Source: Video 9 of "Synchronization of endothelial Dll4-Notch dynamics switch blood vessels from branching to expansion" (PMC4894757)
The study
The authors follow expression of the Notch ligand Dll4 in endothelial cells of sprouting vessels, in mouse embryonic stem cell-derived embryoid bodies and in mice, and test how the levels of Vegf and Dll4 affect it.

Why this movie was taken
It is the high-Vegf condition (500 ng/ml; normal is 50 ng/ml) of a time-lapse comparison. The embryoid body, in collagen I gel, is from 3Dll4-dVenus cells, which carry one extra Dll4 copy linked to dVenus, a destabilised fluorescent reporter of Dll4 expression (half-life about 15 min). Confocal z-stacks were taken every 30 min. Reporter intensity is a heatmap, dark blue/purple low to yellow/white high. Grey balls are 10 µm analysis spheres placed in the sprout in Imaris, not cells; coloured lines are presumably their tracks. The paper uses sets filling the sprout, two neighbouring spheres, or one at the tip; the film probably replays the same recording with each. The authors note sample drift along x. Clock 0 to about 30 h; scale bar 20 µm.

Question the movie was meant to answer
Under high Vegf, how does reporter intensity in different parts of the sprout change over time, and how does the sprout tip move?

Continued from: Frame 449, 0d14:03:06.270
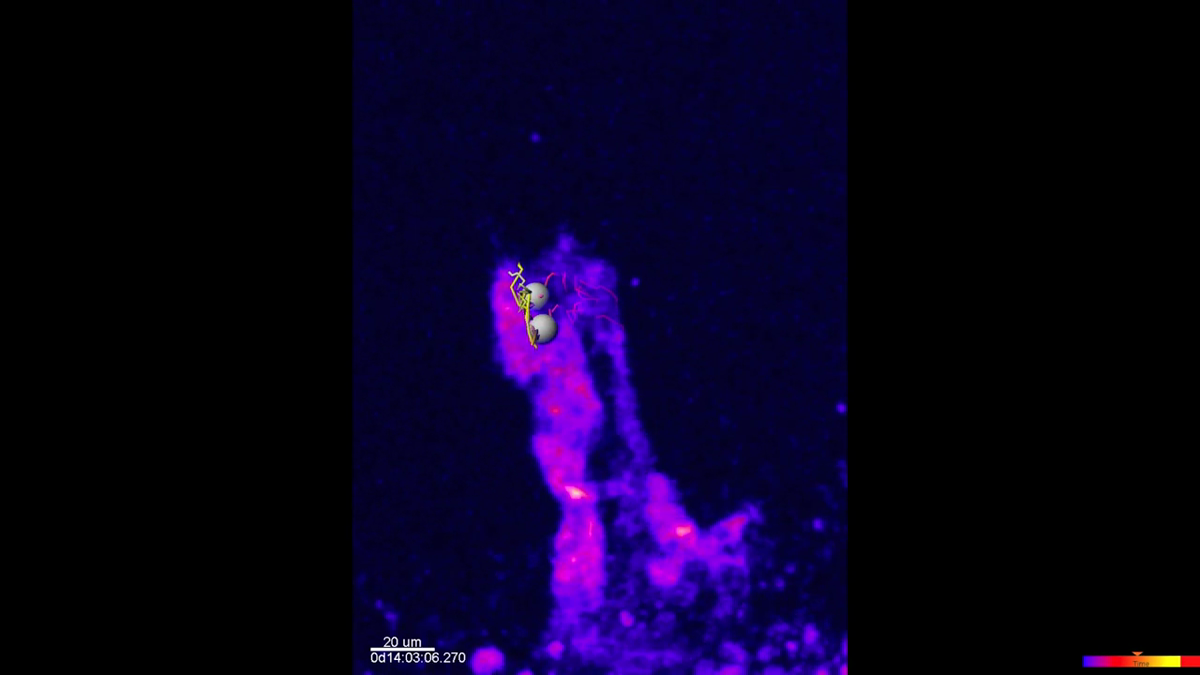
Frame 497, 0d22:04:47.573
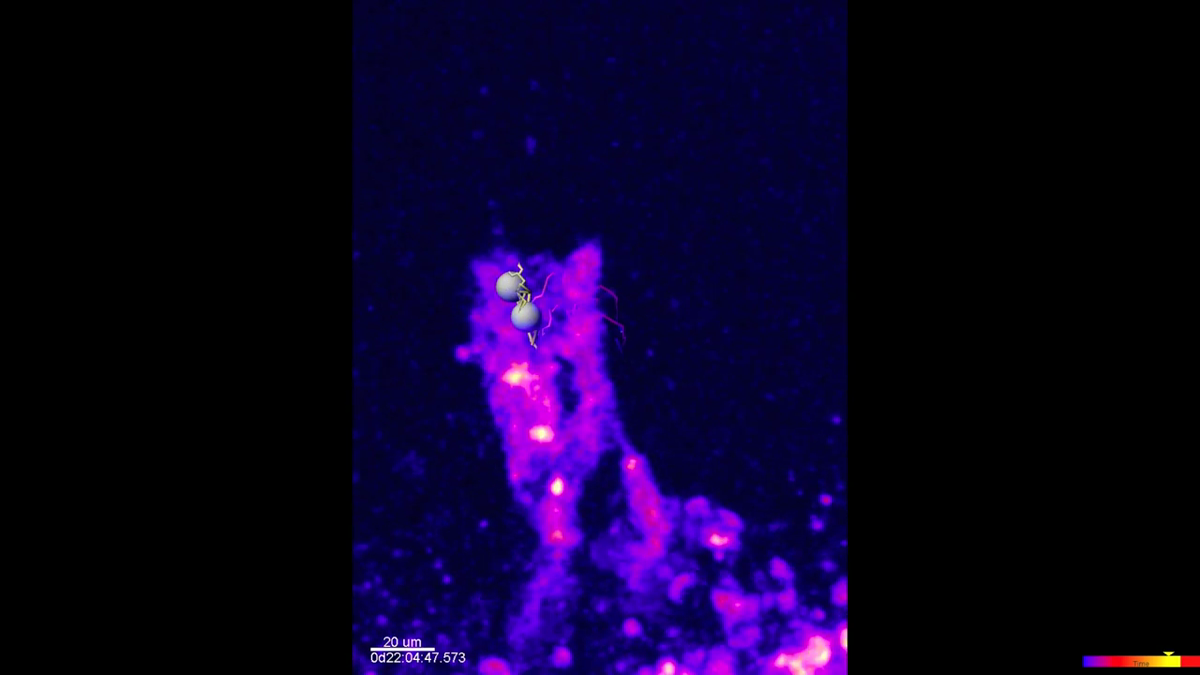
The head's cells and the stalk's cells raise Dll4 at different times. At 16.5 h the strongest expression is low in the stalk, with a lesser spot in the head. By 18 h the lower focus has faded while foci flank the paired spheres. Small foci then multiply along the stalk by 20.5 h, and by 22 h a few intense ones stand roughly 15-20 µm apart along one side, while the region around the spheres is only moderate. Strong Vegf drive may act everywhere, with local Notch feedback offsetting the peaks, though moving cells could also redistribute the foci.

The stalk meanwhile re-forms its side strand: a slit opens behind the head by 16.5 h, and by 19 h the broken strand has folded in and thickened the stalk. The head slips back, then one side recovers, leaving the front near its 14 h position. Cell exchange and re-contact thus produce remodelling without net invasion.

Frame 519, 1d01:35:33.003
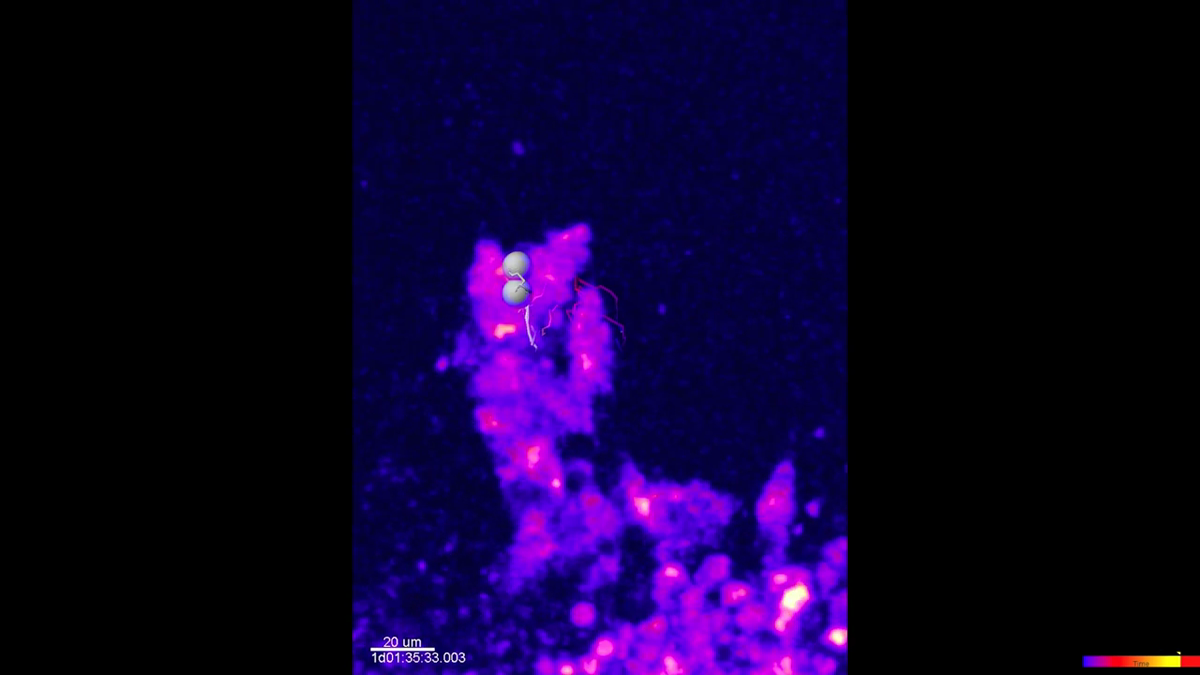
The sprout's head separates from its flank as the flank loses its basal anchor. The side strand is down to a thread by 24 h and gone by 24.5 h, leaving the flank square-ended, and by 25.5 h a slit divides the flank column from the forward lobe. Probably traction redistributes onto weak junctions once the strand fails. The foremost side of the head still gains only about 5 µm.

Dll4 flares at about 23 h in a cross-link between stalk and flank and has faded there by 24 h, a pulse brief enough for the short-lived reporter to resolve. The focus behind the spheres shifts 15-20 µm toward the head between 24 and 25.5 h and is still strong at 25 h. Lower foci stay near their places, so neighbouring regions again differ in timing.

At the embryoid body's edge, a thin process appears by 24.5 h and a cell body fills it within half an hour, so a second site of invasion begins while the main sprout is losing its links.

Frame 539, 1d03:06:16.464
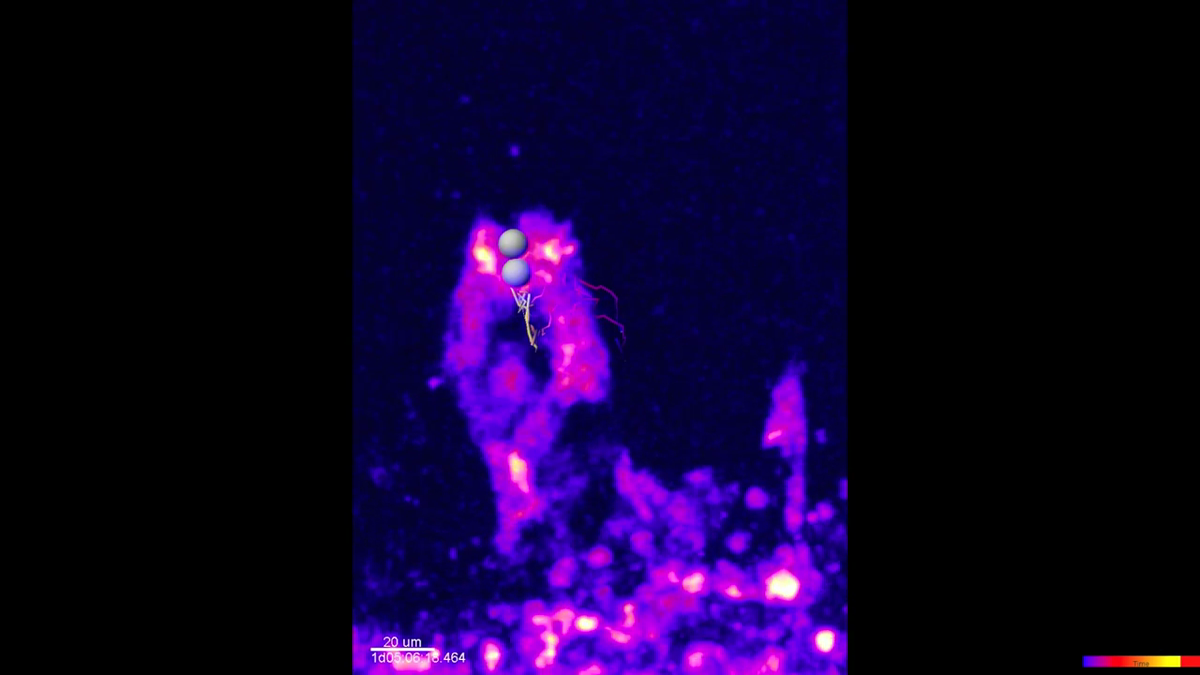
The head's cells raise Dll4 ahead of those of the stalk and flank. Strong foci stand on both sides of the head by 26.5 h, close up into a band just behind the tip by 28 h, and by 29 h lie on both sides of the spheres. The lower stalk focus strengthens only from about 28 h and the flank from 28.5 h, so three regions are bright together by 29 h although they did not start together. The basal cluster stays low, so synchrony remains regional and cannot be explained by Vegf drive alone, unless the drive itself differs locally. Beneath the two spheres Dll4 rises together, consistent with neighbours sharing phase over about a cell's length.

The head nearly detaches from the stalk at 26.5-27 h, then rejoins it around a gap by 28 h as the flank loses its basal links. Adhesions are thus re-formed within about an hour, while the front gains only about 5 µm.

The edge cell keeps invading. Its process extends to 28.5 h, then shortens by roughly 10 µm as the body bunches forward, leaving a tail: probably a grip-and-contract cycle.

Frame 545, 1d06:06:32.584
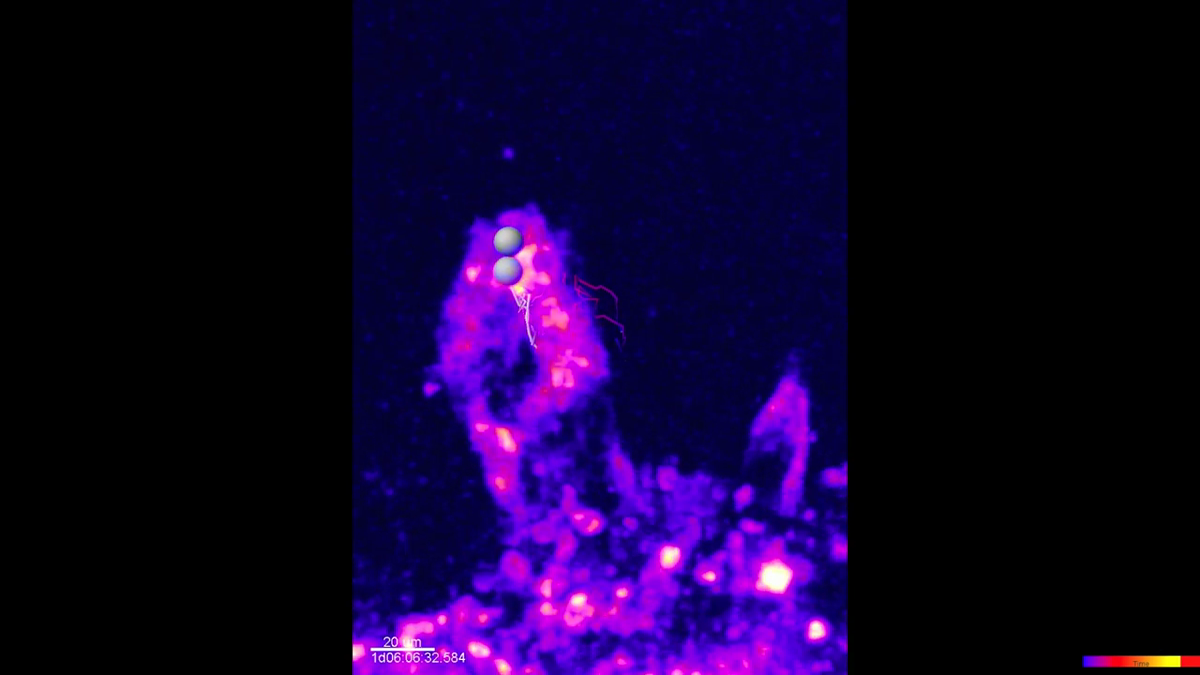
The head's cells fall out of step just after being bright together. At 29 h Dll4 is high on both sides of the paired spheres. By 29.5 h only the stalk side keeps a compact, intense focus, and by 30 h that focus has shrunk to a small spot while the flank side brightens beside the lower sphere. A half-hour fade is about two reporter half-lives, so it fits a sharp drop in Dll4 transcription. The exchange is what Notch-mediated inhibition between neighbours could produce, but it happens once, and cells shifting past each other could mimic it. The flank's focus strengthens before breaking into patches at 30 h.

The patch of cells within the sprout's gap dims and the gap widens, through cell movement or falling Dll4. The front barely moves, so this regional Dll4 turnover still brings no lasting lead.

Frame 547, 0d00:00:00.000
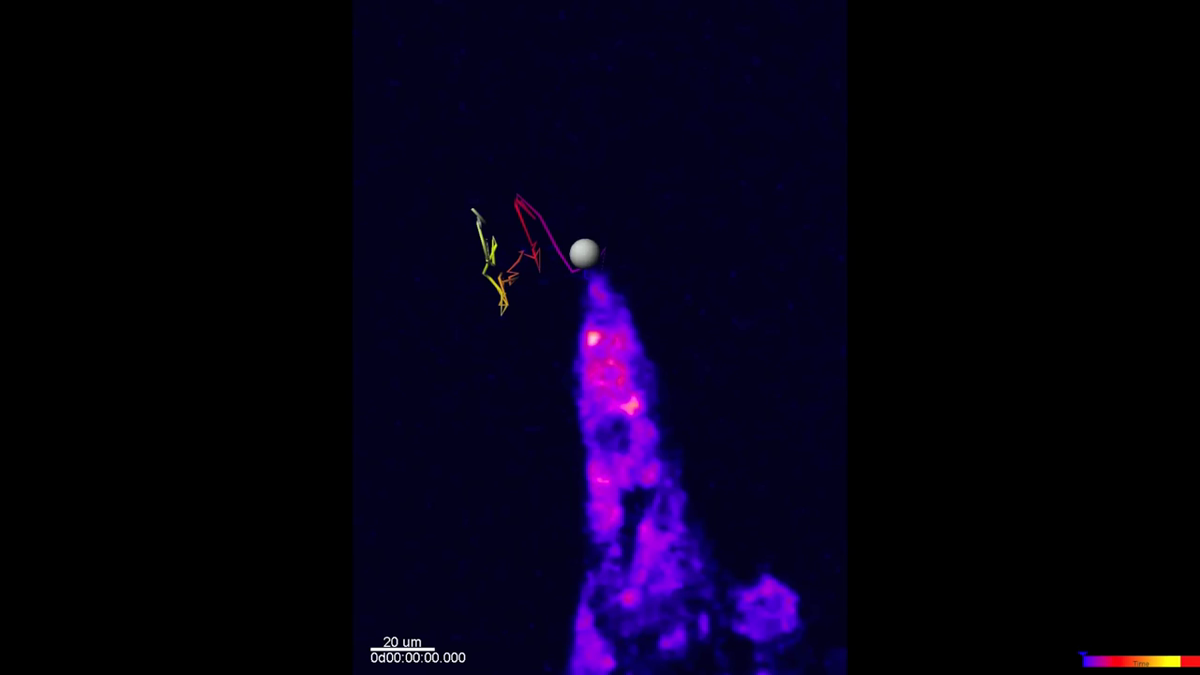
The sprout has not reverted: this is the same recording again, now with one sphere at the tip. Its tip makes excursions and retreats rather than steady invasion. If the coloured line is the tip's full track, the tip advances about 19 µm early, consistent with the long branch, falls back by more than 35 µm, then recovers about 30 µm, ending no further out than its early peak. Sideways drift inflates the track's width but not its reversals, and the sphere may mark successive leading cells rather than one.

With the sprout uncovered, the tip's Dll4 is weak at the start, and the main foci lie about 28 and 50 µm behind the sphere. The tip cell's protrusion therefore leads without detectably high Dll4, although a sphere partly beyond the reporter would under-read its expression. Rounded and elongated dark gaps already interrupt the stalk, so the later splitting may exploit existing weak spots.

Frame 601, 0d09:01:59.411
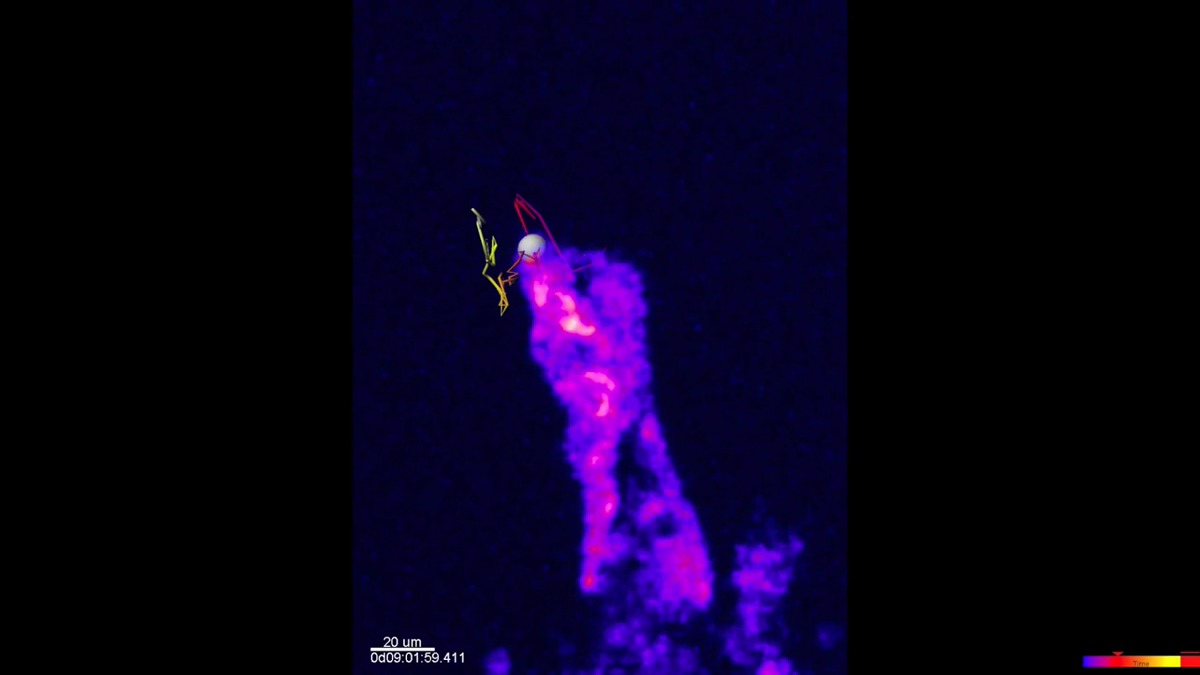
The leading cell extends and then withdraws without the strongest Dll4 ever reaching its front. The tip first slips back 7-9 µm over the first 2 h and wavers until 4 h, then shoots about 18 µm outward by 5 h as one branch grows. It holds, with a brief dip, until 7.5 h and loses about 12 µm in the next half hour, staying near its starting level to 9 h. Retreat is about as fast as advance, and the reversal runs along the branch, so sideways drift cannot account for it. Probably adhesions to collagen at the front fail to hold and the cell contracts back into the head.

During the extension most of the branch expresses Dll4 at a low to moderate level, with a small focus within 5-15 µm of its front at 5-7 h, while the intense foci sit about 35-40 µm behind at its base. The front thus raises some Dll4 as it holds its ground, and the brief brightening at 7 h precedes the collapse rather than preventing it. By 9 h bright foci lie closer to the tip mainly because the tip has fallen back toward them, so this is not Dll4 rising to drive a new advance. A process from the neighbouring side reached furthest at 3.5 h but became the shorter branch.

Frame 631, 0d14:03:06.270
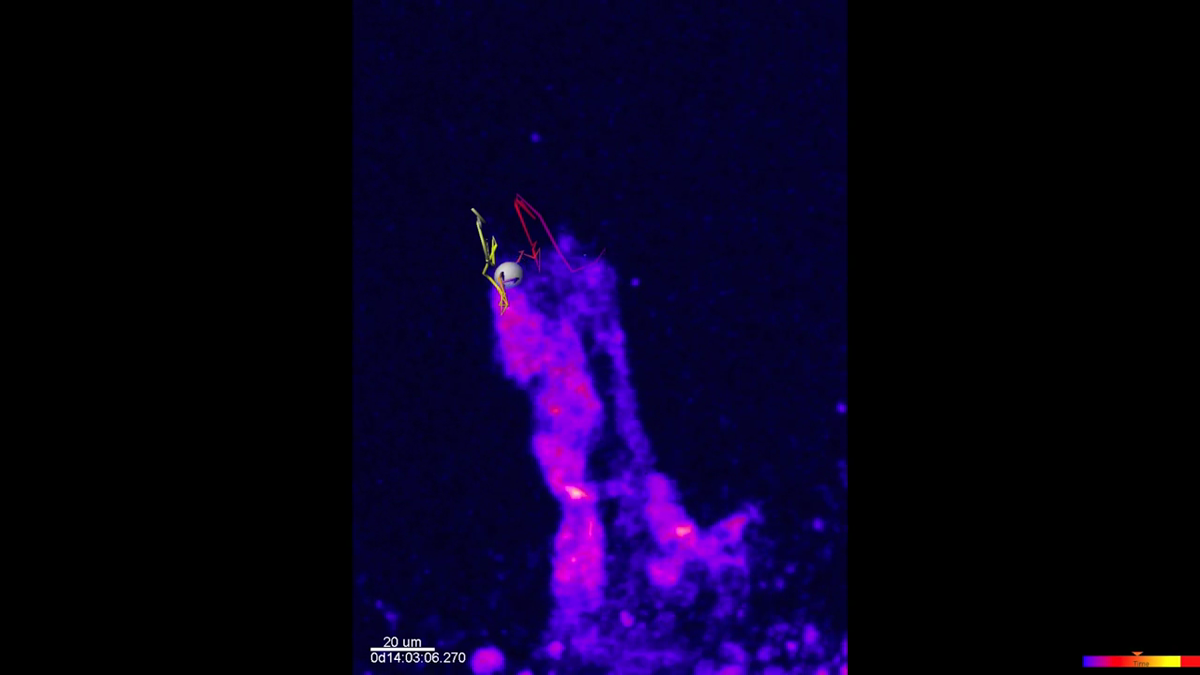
The marked tip cell wavers, then gives ground while a rival on the other side of the head begins to reach forward. The tip dips about 8 µm at 10 h and recovers within half an hour, stays near its 9 h position until 12 h, then slips back about 8 µm by 13 h and keeps there. By 14 h a weakly expressing process from the strand side extends roughly 12 µm beyond it. The lead may be passing between cells, or the weakening strand may be redistributing tension.

Dll4 just behind the marked tip loses its intense foci by 10.5-11 h, well before the lasting slip, and shows only small spots at 11.5-13 h, so expression and position change on different schedules. The strongest focus lies about 40 µm behind the tip at 9.5 h and nearly 70 µm behind at 14 h, with dimming between. Neither side's front therefore carries peak Dll4, although low reporter does not exclude lingering Dll4 protein.

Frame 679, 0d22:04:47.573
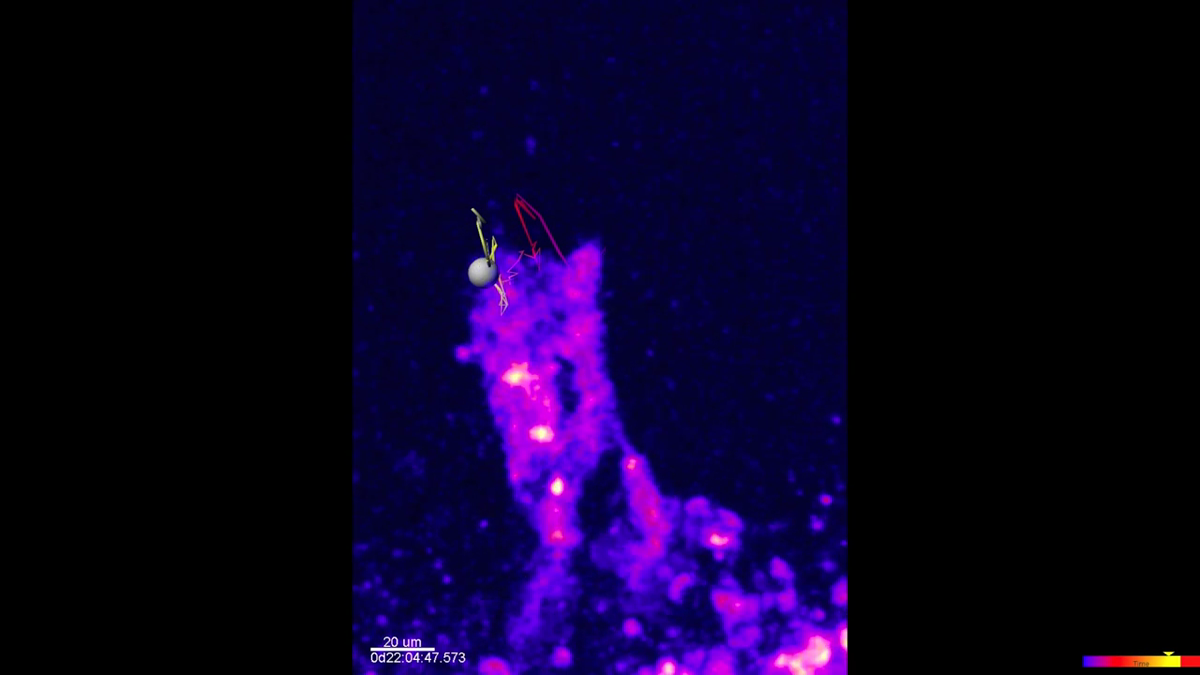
The two sides of the sprout's head retreat and then recover out of step, so the lead alternates without net gain. The marked tip is back near its 14 h position at 16.5 h, drops roughly 10 µm by 18 h, regains about 4 µm by 19 h, then falls again to its lowest point at 20 h before recovering about 13 µm by 22 h. The strand side falls back further by 18 h, then pushes out to about 10 µm beyond the marked tip. Probably the cells keep testing the collagen without lasting grip, and losing the strand may have let the front recoil.

Dll4 rises at the front this time: spots behind the tip at 16.5 h grow by 17.5-18 h into some of the strongest expression in the sprout, within about 10 µm of the tip as it retreats. Front expression alone therefore does not sustain invasion, and the front is not always weak. By 22 h the front is dim again while it recovers, with the nearest intense focus about 35 µm back. Cells bunching as they retract could have exaggerated the 18 h peak.

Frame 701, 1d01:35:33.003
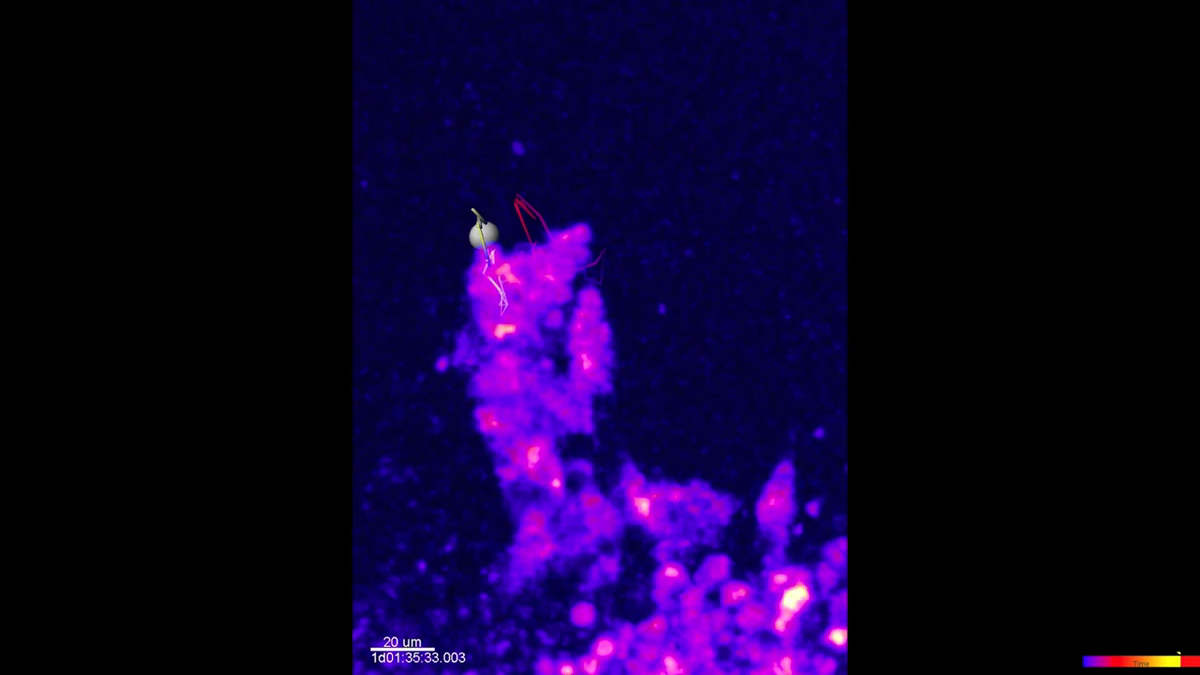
The marked side of the sprout's head advances in two short bursts separated by a retreat. Its tip moves about 9 µm outward within the first half hour and a little further by 23.5 h. It gives back 7-9 µm by 24.5-25 h, then regains nearly all of it by 25.5 h. The strand side creeps out only about 5 µm and keeps its ground, so its 10 µm lead shrinks, returns by 25 h and shrinks again, while the marked tip gains about 12 µm in all. Such fast reversals suggest repeated gripping and slipping on collagen. The tip retreats while the basal strand fails, so losing that anchor does not immediately free it.

During the first burst the front expresses little Dll4, with the strongest nearby focus 40-50 µm behind at 23.5 h. In the second, that focus moves forward about as far as the tip, staying roughly 30 µm behind, while a moderate spot appears within 15 µm. Probably several cells shift forward together, so advance has no fixed Dll4 signature.

